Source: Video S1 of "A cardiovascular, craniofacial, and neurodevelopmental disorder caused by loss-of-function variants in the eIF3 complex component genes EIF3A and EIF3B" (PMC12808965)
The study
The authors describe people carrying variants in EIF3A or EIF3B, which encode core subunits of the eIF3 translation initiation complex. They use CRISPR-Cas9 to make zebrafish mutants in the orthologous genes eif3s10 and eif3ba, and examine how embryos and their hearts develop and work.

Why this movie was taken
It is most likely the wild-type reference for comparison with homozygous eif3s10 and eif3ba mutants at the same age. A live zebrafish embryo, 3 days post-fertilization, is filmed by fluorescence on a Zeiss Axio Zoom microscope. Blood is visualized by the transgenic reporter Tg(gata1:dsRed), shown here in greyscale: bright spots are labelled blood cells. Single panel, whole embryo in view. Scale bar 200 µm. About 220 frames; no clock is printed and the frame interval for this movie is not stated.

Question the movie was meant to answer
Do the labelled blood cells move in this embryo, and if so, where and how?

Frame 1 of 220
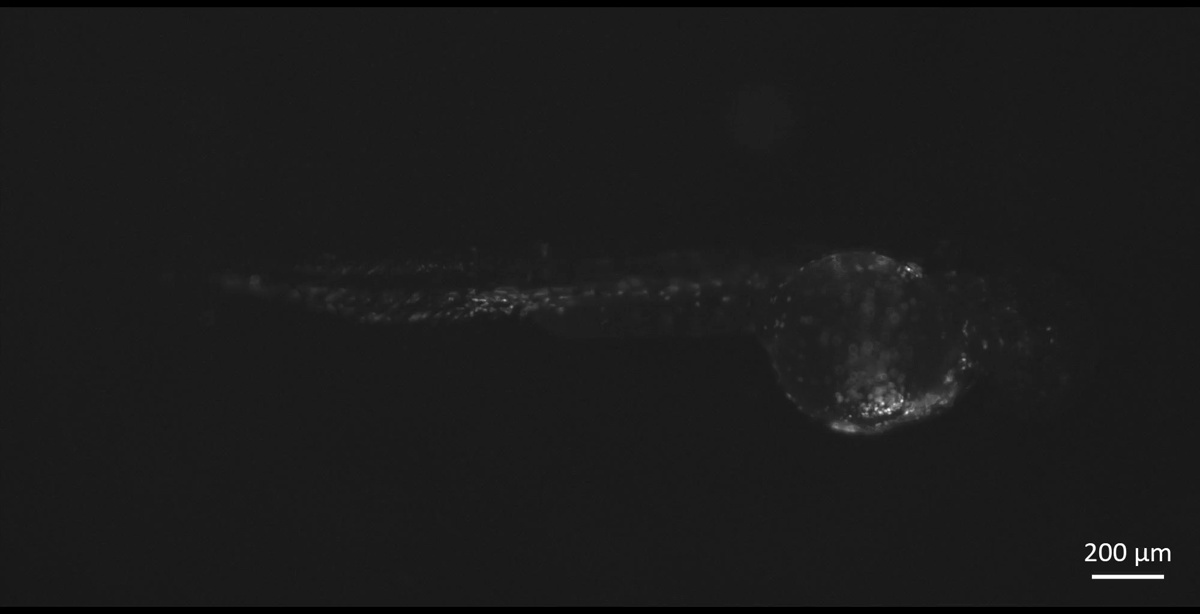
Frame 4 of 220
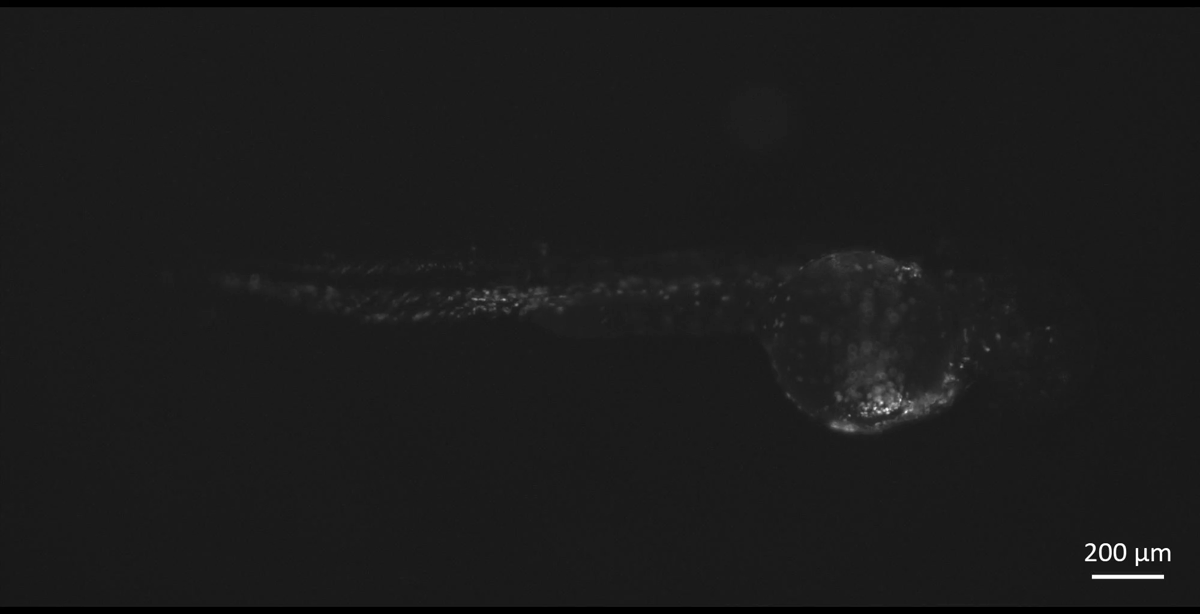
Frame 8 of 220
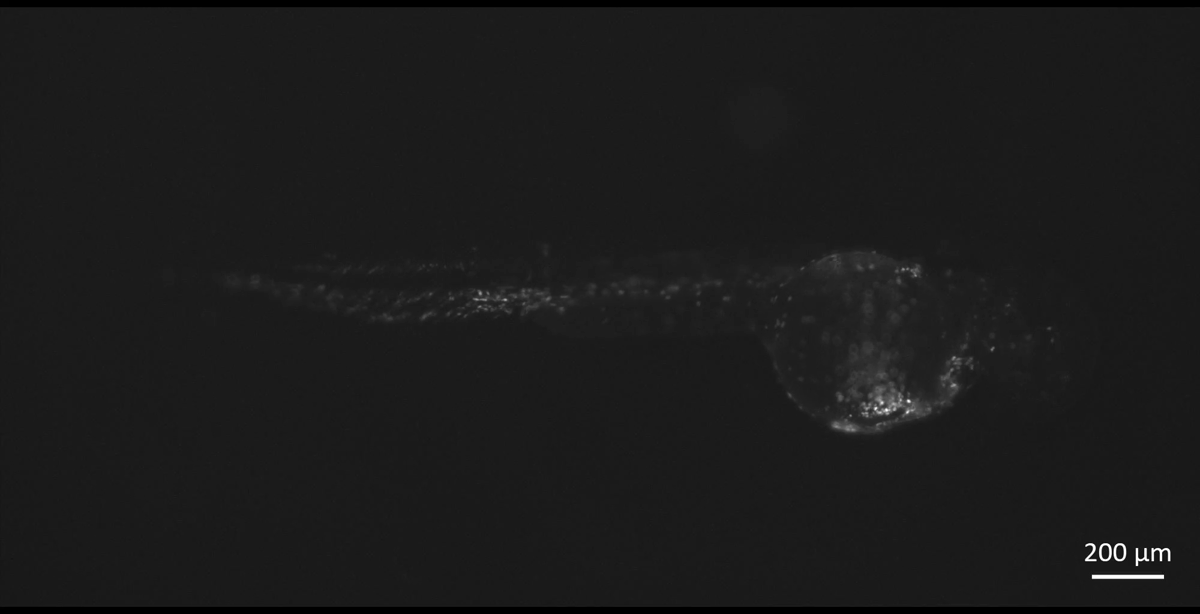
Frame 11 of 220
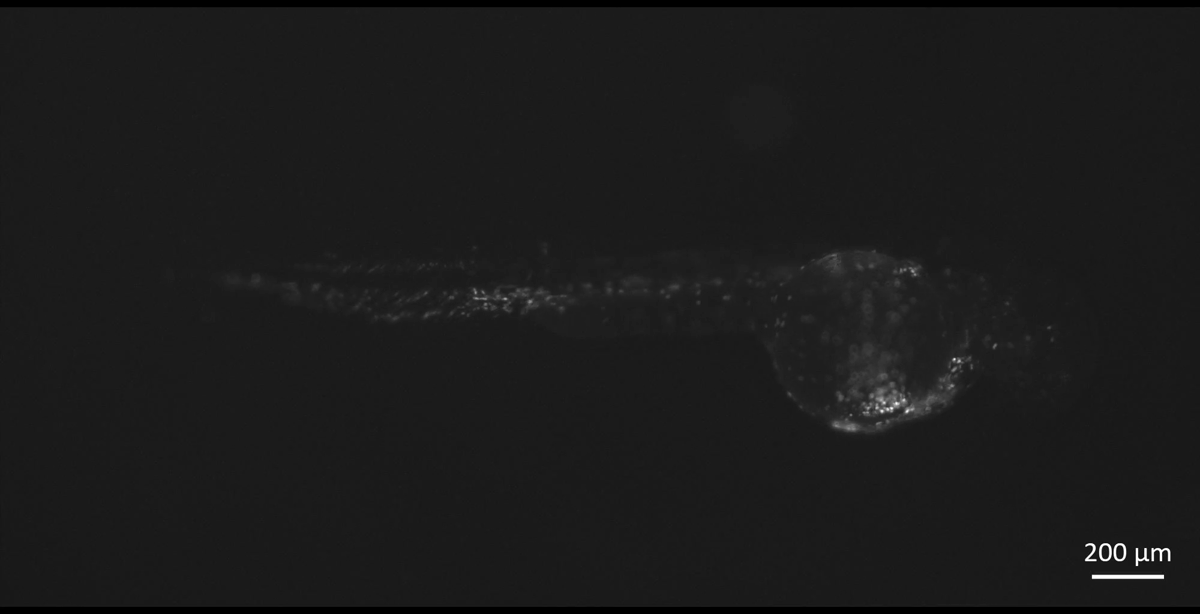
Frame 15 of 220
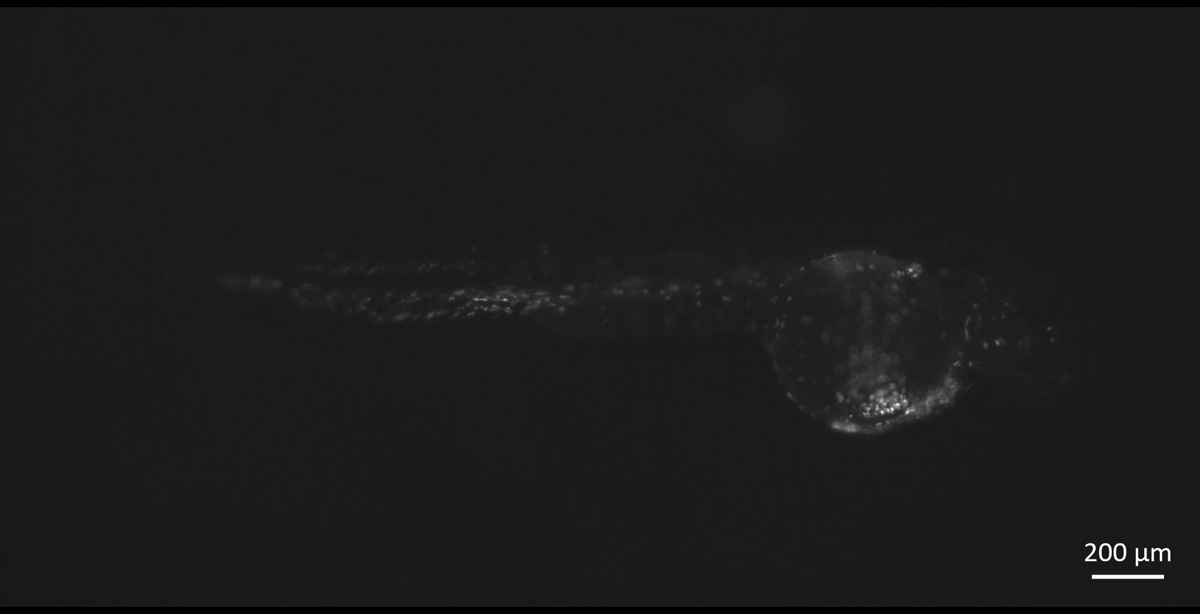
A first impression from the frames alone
Red cells load the venous column during the movie while the ventral collection fades, so venous return may not be at steady state. Early on (frames 1-32) the dorsal and middle parts of the column hold scattered dim cells. From about frame 101, and clearly by 157-203, a denser, nearly continuous band of cells crosses the yolk. The kymograph adds new descending tracks from the dorsal side, and the bright ventral band weakens after about frame 138. At the creep recorded in the notes (about 22 µm per beat dorsally, 6 µm ventrally, 15 beats), the movie probably covers less than one full transit of a yolk about 500 µm high. The notes' claims of balanced return and replaced cells therefore go beyond what this duration can show. A slow wave of cell density may be passing, for example after mounting, anaesthesia or an earlier flow disturbance. Vertical drift of focus could mimic part of this.

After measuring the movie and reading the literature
Blood-cell clumps drift over the yolk, nothing loads
In one young zebrafish, uneven clumps and gaps of red blood cells drift slowly down the vein over the yolk, so some stretches fill while others empty, but the vein as a whole holds about the same amount of labelled blood throughout this short film.

In the 3-day embryo, blood returning to the heart crosses the side of the yolk in a broad vein, probably the common cardinal vein. The first reader saw this column fill with red cells while the collection below faded, and suspected that venous return was not steady. There is one wild-type movie, so everything here concerns one embryo over about 15 beats.

The local changes are real. In the middle of the column the cell signal rises from about 6 to 10 grey levels above yolk, and more cells are detected. The brightest ventral pixels roughly halve after about frame 157, although mean ventral signal drops only 6.6%. Twenty-three fixed yolk spots keep their median brightness within 0.3%. Both mutant movies, with no flow over the yolk, show almost no such change.

But the column does not load. As the middle fills, the lower column thins by a fifth, and the dorsal part rises and falls again. The total varies by about 4% without trend.

Drift of an uneven supply explains most of this. The pattern travels downward in 22 of 23 depth pairs, with a delay within 30% of that predicted from cell speed in 16 of 23 (10 of 23 before removing fixed light). The misfit is systematic: the pattern is usually somewhat faster than predicted (18 of 23). The pairs overlap and are not independent. Speed is steady within 13% at 7 of 8 depths; beside the pool it falls 40%. A few tracks suggest modest acceleration higher up, so perfectly steady flow is not claimed.

Simulated random arrival gives swings at least as large as those seen, so no special event is needed. The column total is in fact steadier than in 99% of simulations, so arrivals may not be random. The ventral fade is mostly one bright cluster that creeps towards the inflow and disappears; entry into the heart was not followed.

The reader's caution about duration holds. Integrated speeds give roughly 750 frames, about 50 beats, from dorsal column to pool, against 220 frames filmed (inferred). Neither long-term balance nor imbalance can be established. Recovery from mounting is not required, but is not excluded.

The paper uses the movie only to show that wild-type blood circulates; its zebrafish figures and Figure S7 show no red-cell density. Irregular arrival of red cells is known in zebrafish trunk vessels (PMC5747476). This is an ordinary instance in another vein, useful mainly as a warning against judging venous balance from fifteen beats.

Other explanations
1. Recovery of venous return after mounting, anaesthesia or disturbance (about 12%). For: a sparse zone exists at frame 1; sparse tracks hint at faster dorsal/middle flow later; history unknown. Against: better-sampled speeds change by 13% or less at 7 of 8 depths; no net gain; dorsal signal rises and falls back.
2. Local slowing or hold-up near the pool (about 5% as main cause). For: speed at y=395 falls 40%. Against: it is one depth, beside bright fixed light, and cannot produce the earlier dorsal and middle pattern.
3. Focus drift (about 5% as main cause). For: early 13-18% rise in spot contrast; pool sharpness 0.363 to 0.325 and ventral edge 0.433 to 0.393. Against: fixed-spot intensity constant, left-yolk sharpness flat, neighbouring segments change in opposite directions. It may contribute to the ventral fade.
4. Bleaching or display scaling (under 2%): background and fixed spots constant.
5. Regular slow density oscillation (under 5%): at most one crest and gap are seen, so untestable.

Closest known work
Nearest opened: PMC5747476 (passages), 4 dpf zebrafish trunk. It expects Poisson noise in cell number, finds fluxes varying greatly in time, and exponential inter-entry intervals into unoccupied vessels. Same: irregular red-cell arrival. Differs: capillary-scale vessels with occlusion. Left as new: only that one embryo shows clumps and gaps drifting down the wide vein over the yolk.
PMC9251365 (opened, passages): dsRed red cells in 2-6 dpf trunk vessels, with tracking and hematocrit; needs windows large enough to hold enough cells. Differs: trunk vessels, averages.
PMC5054008 (opened, passages): model of the caudal vein plexus; nothing on the yolk column in passages read.
PMC10721208 (search abstract only): cell-and-plasma model of microvessels.

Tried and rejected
Net loading: rejected, total constant. Whole-field focus or bleaching: rejected by 23 fixed spots. Frame ~142 event as trigger: rejected, middle filling begins by about frame 60-70 and the ventral fade after ~157. First speed measurement (raw, integer-pixel) replaced, because fixed light pulled the dorsal estimate about: raw 0.286, median-subtracted 0.443 px/frame at y=305. My first lag comparison listed mainly agreeing pairs; in a check, 4 of 8 pairs were within 25%, three (315-335, 325-345, 350-370) were 27-38% short and one failed; the full set is now in a check. One-dimensional prediction of the final profile was indecisive: sideways convergence and focus-dependent brightness spoil conservation. Crossing counts (0-5 per window) are too few. Ten searches of a title/abstract index found no yolk-vein density wave: weak evidence of absence.

